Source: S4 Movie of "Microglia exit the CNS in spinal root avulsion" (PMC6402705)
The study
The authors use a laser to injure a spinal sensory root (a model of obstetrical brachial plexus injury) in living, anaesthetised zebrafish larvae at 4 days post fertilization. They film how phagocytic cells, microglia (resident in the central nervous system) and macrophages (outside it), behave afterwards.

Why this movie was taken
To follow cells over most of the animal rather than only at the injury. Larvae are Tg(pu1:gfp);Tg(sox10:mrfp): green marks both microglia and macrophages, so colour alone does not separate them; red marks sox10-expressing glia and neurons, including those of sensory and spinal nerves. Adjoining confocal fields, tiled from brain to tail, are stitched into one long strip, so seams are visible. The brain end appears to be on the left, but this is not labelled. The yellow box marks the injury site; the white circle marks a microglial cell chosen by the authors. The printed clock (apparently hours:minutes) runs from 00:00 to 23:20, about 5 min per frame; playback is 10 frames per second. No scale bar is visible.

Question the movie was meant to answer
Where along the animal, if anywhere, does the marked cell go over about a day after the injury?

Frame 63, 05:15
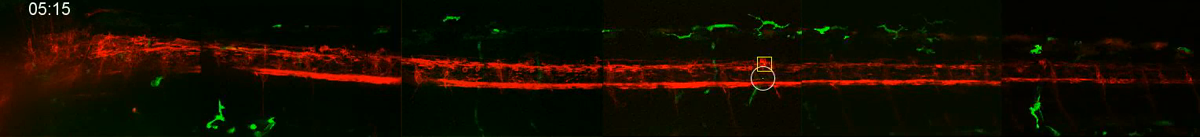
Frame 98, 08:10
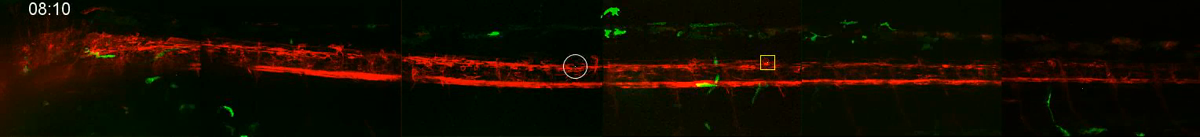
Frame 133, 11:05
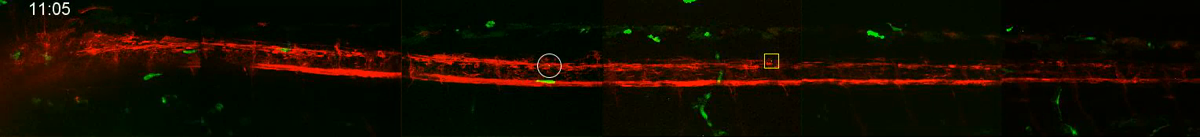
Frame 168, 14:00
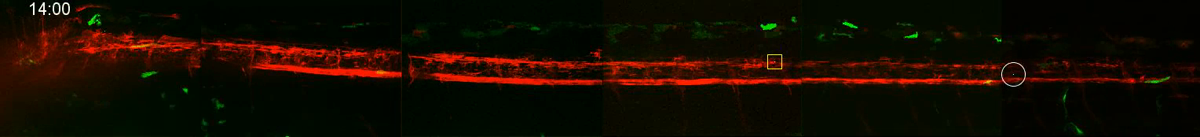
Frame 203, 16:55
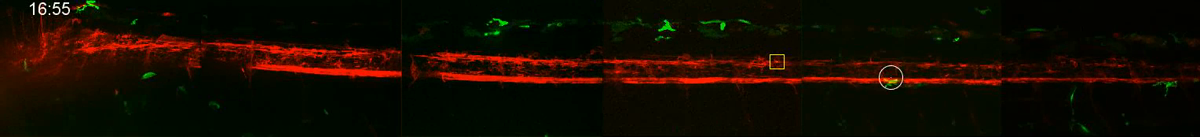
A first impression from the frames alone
One axial level far from the wound repeatedly gathers phagocytes, and the marked cell slows or turns near it. Seen: slender dorsoventral pu1:GFP profiles recur at this level around 04:05, 06:45 and 09:25. A phagocyte descends there from dorsal tissue at 19:20-19:30 and stays on the ventral tract until about 22:00. A small rounded cell reaches the dorsal cord edge at nearly the same level by 21:45 and stays. The marked cell dwells near here around 09:25 and again at 19:10-20:10. Relative to the root these positions agree to a fraction of a segment. Inference: the level may be an entry route or signalling niche, perhaps a vessel or segment boundary, where peripheral and cord phagocytes meet.

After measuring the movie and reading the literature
Immune-cell "gathering site" is probably a blood vessel
In one larval fish, the trunk level where immune cells repeatedly appear far from the wound is busier than its nearest neighbours, but it looks like one of at least four similar vertical tracks, probably blood vessels beside the spinal cord, and nothing shows that cells enter the cord or meet there.

Two tests that would settle this cannot be run: there is no vessel marker and no depth, and only one larva covers several segments.

The first reader noticed that a level about five segments headward of the injured root kept showing green phagocytes. The events are real. Thin upright profiles recur there. A bright cell comes down from dorsal tissue at frames 230-237 and is gone by 265; a small round cell reaches the dorsal cord edge by frame 262 and stays.

There is also a real excess, which counts against a dismissive reading. In the first 225 frames the level is lit in 106 frames, against 41-64 at seven other levels, and has 21 tall thin objects against 1-7. But two of the nine other levels, both within about a segment of the wound, are busier, with 122 and 118 lit frames. Separate visits are about as frequent at several neighbours (18 against 14-21), although at a stricter threshold this level has the most. The late rise is two cells; it is the highest of the ten levels then, narrowly at the usual threshold, and a single cell tailward of the wound stays as long.

Summed over time, the profiles draw a continuous bent line from dorsal tissue, across the cord, to the ventral trunk. Similar lines appear at 4 of 10 levels, with a fifth partial; five show none. Most profiles last one frame, and the ventral part often lights with the part over the cord, though weakly at two levels. Below the cord the lines are 22-26 pixels from the nearest red nerve root at all three levels where this could be tested; this level has no visible root. Blood vessels lying beside the cord fit best: they are reported to enter the zebrafish cord only in late larvae. So the reader's guess of a vessel is plausible, while an entry route, a signalling niche or a meeting place is not shown. The round cell sits on the line; the bright cell travels beside it.

The marked cell adds no support. The circle's steps near this level are ordinary. It holds visible green in 36 of 281 frames, above chance (about 22) but with the steadiest run early, so slowing or turning of a cell here cannot be read from it.

The source paper's S4G legend names macrophages in vasculature, although that panel and S11 were not available. None of the six figures opened maps phagocytes by level. What remains new is only the uneven use of levels in one larva, with cause unknown. A vessel reporter, optical sections and uninjured larvae would decide.

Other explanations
1. Privileged entry route or signalling niche (about 8%). For: excess over immediate neighbours; two late cells within about 3 h. Against: 718 and 759 are busier, visits are not clearly more frequent, 882 holds a cell as long. Entry and signalling untested.
2. Crawling along spinal nerves or muscle boundaries (about 10%). For: similar shape and spacing. Against: lines 22-26 px off red roots at 3 of 3 testable levels; muscle boundaries have no marker.
3. True cord entry by the bright late cell (about 10%, that one cell). For: it overlaps the cord from dorsal to ventral edge. Against or missing: projection only.
4. Stitching artefact (under 2%): x~480 is about 80 px from the nearest seam.
5. One better-perfused or larger vessel at 483, giving a real but ordinary excess (included in the best explanation; untested).
6. Contact making the marked cell turn: cannot tell, as no cell is visible in most circles.

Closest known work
Nearest: PMC6402705 (source, opened by keyword): same line and stage, macrophages in vessels named in the S4G legend; panel not seen. Left as new: only the uneven use of levels, in one larva.
PMC10409570 (opened by keyword): vessels enter the zebrafish cord only in late larvae; does not follow phagocytes.
PMC4553390 (opened by keyword): about 30% of cord microglia patrol along the cord without injury; no segmental site.
PMC8651297 (abstract only): microglial precursors use hyaloid vessels to enter the retina.
PMC12916771 and PMC11661168 (abstracts only): perivascular macrophages in wounded larvae.

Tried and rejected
No excess at all: rejected, the level does exceed its immediate neighbours. Sole hot spot: not supported, 2 of 9 other levels are busier in frames 1-225. Marked cell slowing there: not supported. Nerve tracks: rejected at 3 of 3 testable lines, not testable at 483. Seam artefact: rejected. A line in every segment: not shown, clear at 4 of 10 levels. Other movies: fields too small.

